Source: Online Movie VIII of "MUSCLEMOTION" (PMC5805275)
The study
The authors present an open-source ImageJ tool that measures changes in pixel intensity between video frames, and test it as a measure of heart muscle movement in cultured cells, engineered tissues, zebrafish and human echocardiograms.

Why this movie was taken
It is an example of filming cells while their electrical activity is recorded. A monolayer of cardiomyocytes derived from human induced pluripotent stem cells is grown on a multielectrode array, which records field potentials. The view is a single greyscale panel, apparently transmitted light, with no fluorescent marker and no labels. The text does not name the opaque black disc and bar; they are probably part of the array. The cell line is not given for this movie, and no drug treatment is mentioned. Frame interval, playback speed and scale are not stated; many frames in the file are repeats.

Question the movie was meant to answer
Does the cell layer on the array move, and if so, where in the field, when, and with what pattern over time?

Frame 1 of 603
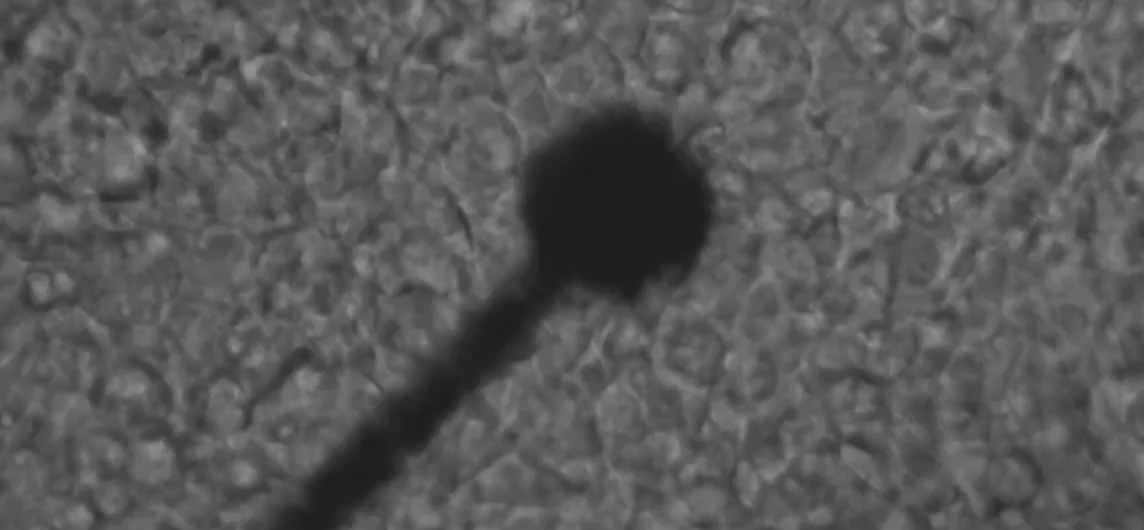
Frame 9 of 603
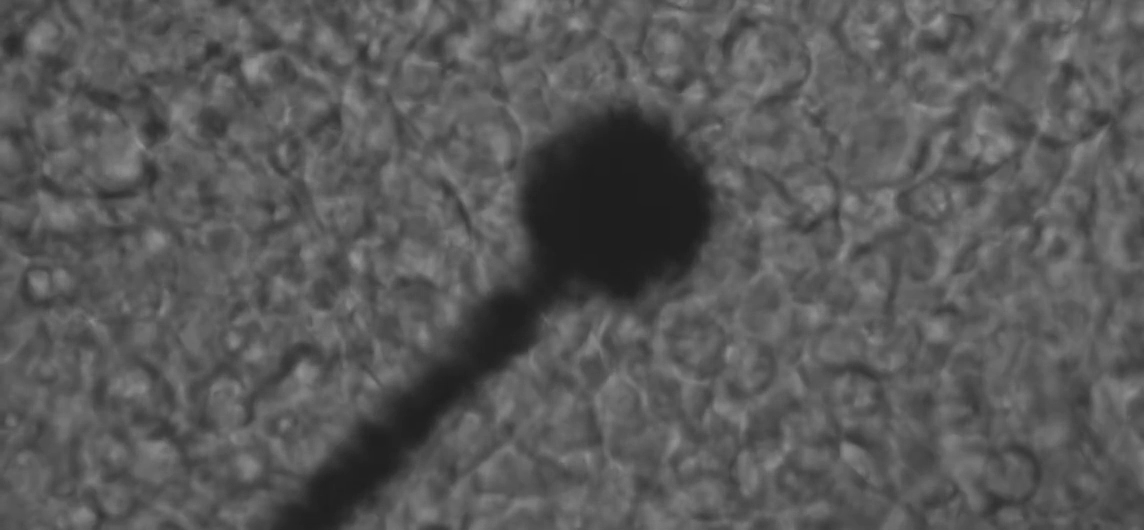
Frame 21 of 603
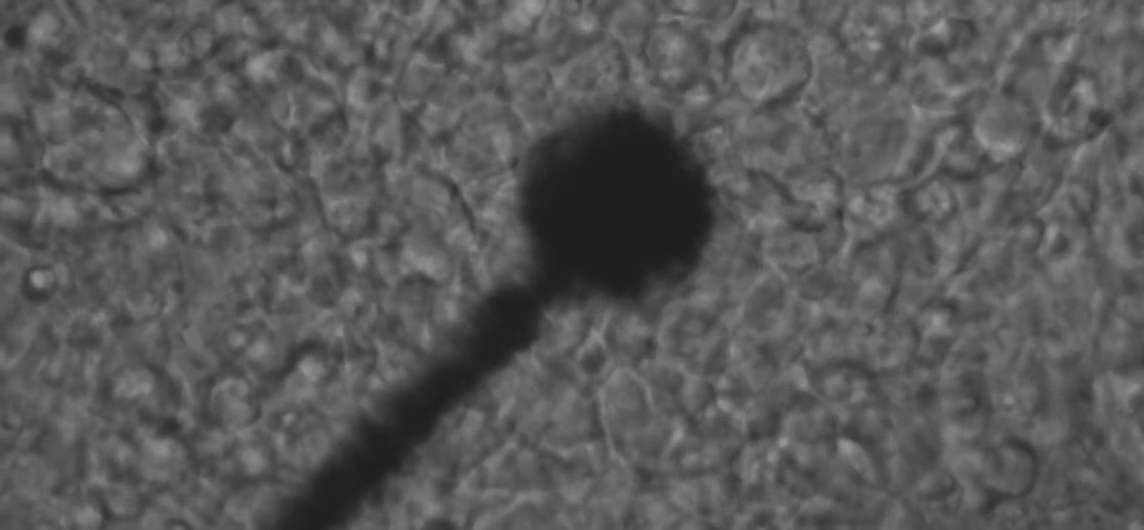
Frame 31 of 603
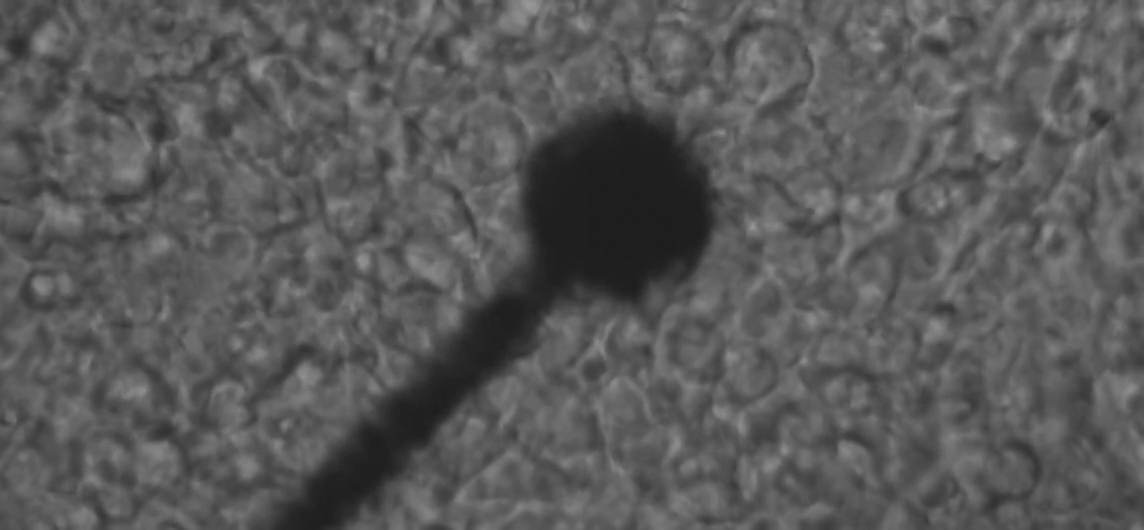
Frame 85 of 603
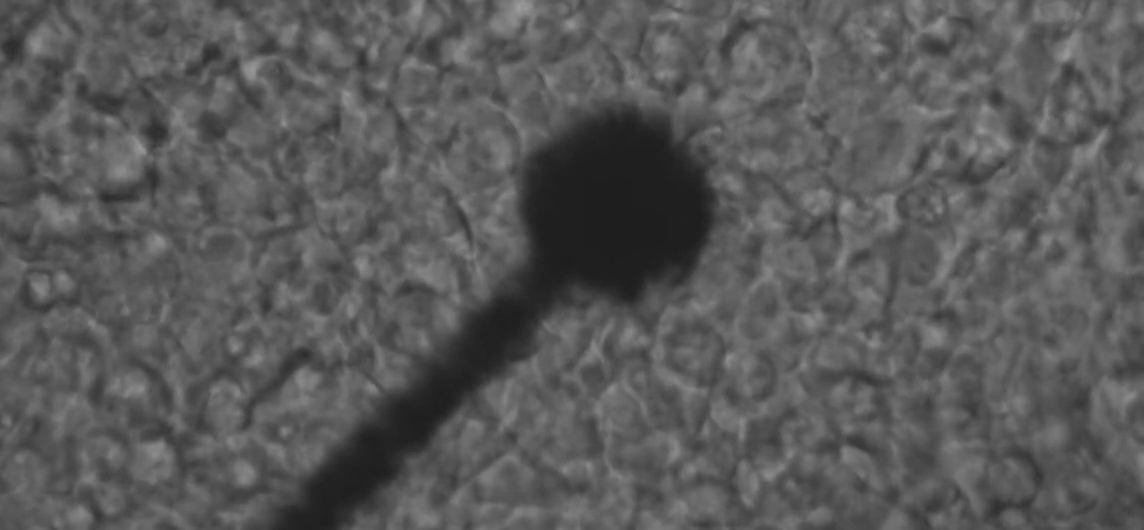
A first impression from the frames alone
Looped path: cells swing sideways past rest toward the lead before settling, in every beat. Seen: these cells first move with the sheet, away from the lead. As cells below the disc start to recoil, they swing toward the lead by about a tenth of a cell width, then return. The swung position is plain at frames 292 and 563, compared with plateau views such as 21, 189 and 463, and the notes report it in all seven beats. Inference: a single contractile focus with simple elastic recoil would retrace one line. A loop needs at least two forces with different directions and end times, such as a neighbouring region still contracting after the first has let go, or inertial or viscoelastic rebound. A pixel-difference measure would merge the swing into the relaxation peak and could misreport relaxation time.

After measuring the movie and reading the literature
Heart cells return by a different route
In every one of seven beats filmed, many cells on the left of one sheet of stem-cell-derived heart muscle travel out one way and come back another, and about a quarter of them swing sideways past their resting place on the way, probably because neighbouring patches let go at different times.

The tests that would settle the cause, local calcium, traction force and cutting the sheet, cannot be run on a movie. What follows about cause is inference from one dish.

Cells in this sheet of heart muscle do not come back the way they went. In the left third of the field, 61 of 73 tracked patches drew an open loop, all clockwise, in 7 of 7 beats; in the middle 44 of 72, on the right 20 of 78 with mixed sense. The stronger claim, a sideways swing beyond rest, is narrower: 21 of 73 patches on the left, 2 of 72 in the middle, none of 78 on the right. Of the reader's three features, the large cell and the bright spot pass rest in 7/7 beats. The lower-left pair, as I identify it, does not: it moves rightward from the start.

It is not an imaging fault. A simulated straight path gives no loop, and filters, patch sizes and reference frames do not matter. The disc is nearly still. Against this, the bright spot changes shape, and its centroid shows the swing but not the passage beyond rest.

Order matters for the cause. The swing begins before either the same cells or those below the disc recoil, in 7/7 beats. This rejects inertial rebound and the reader's stated order. The left regions are stretched while the others shorten, and the upper-left stretch is released before every other region in 7/7. So the reader's 'neighbour still contracting' is favoured, at about 65%. Against it, the upper-left also starts earlier, so part of the lag could be a start delay, and the regions were picked after seeing the map. A single force with one relaxation rate per axis fits poorly, but a many-mode viscoelastic sheet is not excluded.

The sideways excursion also appears in movie III, a monolayer (59 of 120 patches), less in a single cell (13 of 74), and not in aligned cells on a gel (0 of 58). These preparations differ in many ways and are not controls. The claim that the swing distorts relaxation time is not supported: the right side, without the swing, gives the same half-time.

The source paper plots only scalar traces for this experiment, in a crop that leaves out most of the left-edge loops, and says its tool lacks direction. Rigid supports are known to give regional tug-of-war (PMC9299844), and relaxation order varies on arrays (PMC7511828). What is left as new is the closed path itself.

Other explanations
1. One force time course in a viscoelastic sheet, deformation shapes relaxing at different rates (about 15%). Tested in simplest form (one rate per axis): unexplained residual is 47-54% for the upper-left and 22-37% for the left in 7 beats, against 0.03% for a simulated single-force control. That speaks against the simple form; a many-mode sheet is not excluded.
2. Start delay alone: an activation or conduction lag with equal duration everywhere (about 10%). For: the upper-left rises first in 7/7 against top, bottom and right. Against: release lags exceed rise lags for bottom and right (roughly 3 versus 1.5 steps), and lower-left rises about 0.4 step later but releases about 4.5 steps later.
3. Out-of-plane motion or lensing as main cause (about 7%). For: features change brightness and shape. Against: coherent over many textures and four references.
4. Inertial rebound (under 2%). The swing precedes recoil in 7/7; sheets at this scale are overdamped (established knowledge).
5. Stage, tracker or repeated-frame artefact (under 2%). Right side does not swing; synthetic path gives no loop.

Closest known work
NEAREST: PMC9299844 (opened, passages). hiPSC-CM monolayers on rigid glass or plastic show regionally varied multiphasic contraction, analysed with MUSCLEMOTION, absent on soft gel; their model has strong cells shorten and weak neighbours stretch, with reversals within a beat. Same: tug-of-war on a rigid support. Left as new here: the two-dimensional closed path, its constant sense in 7/7 beats, and the sideways passage beyond rest in 21 of 73 left patches; none was found in the passages I read.
PMC7511828 (opened, passages): motion vectors with field potentials on arrays; relaxation spreads from a central region that may be passively stretched, and contraction order need not match excitation order. Differs: vectors and speeds; no cell path found.
PMC5583397 (opened, passages): convergence separates active centres from passively stretched surround. Same logic; no loop found.
PMC6895104 (opened, passages): strain maps of beating P19 cells with compressed centre and tensile flanks, about 5 frames/s; no path found.
PMC3984432 (opened, passages): single iPSC cardiomyocytes lack one main contraction axis; no loop found.

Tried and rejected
- Stage or array motion and tracker bias: rejected.
- Bright-spot centroid as a position measure: unreliable, and it does not show passage beyond rest.
- 'All three named features first move away from the lead': fails for the lower-left pair.
- 'Swing as cells below recoil': swing is earlier in 7/7.
- Swing as the cause of the high relaxation velocity peak or of misread relaxation time: not supported. Relaxation/contraction speed is about 1.4 in the looping upper-left and about 1.6 on the right; half-relaxation of pixel difference is 14.6 and 14.7, bottom 13.9. The upper-left upward component alone is half gone at 11.6 and the total at 13.7, so one axis would read differently from the total.
- My earlier view that all regions start together: withdrawn, the upper-left starts first.
- Simple one-rate single-force model: poor fit.
- Literature searches for looped trajectories: no exact match in titles and abstracts of open papers.

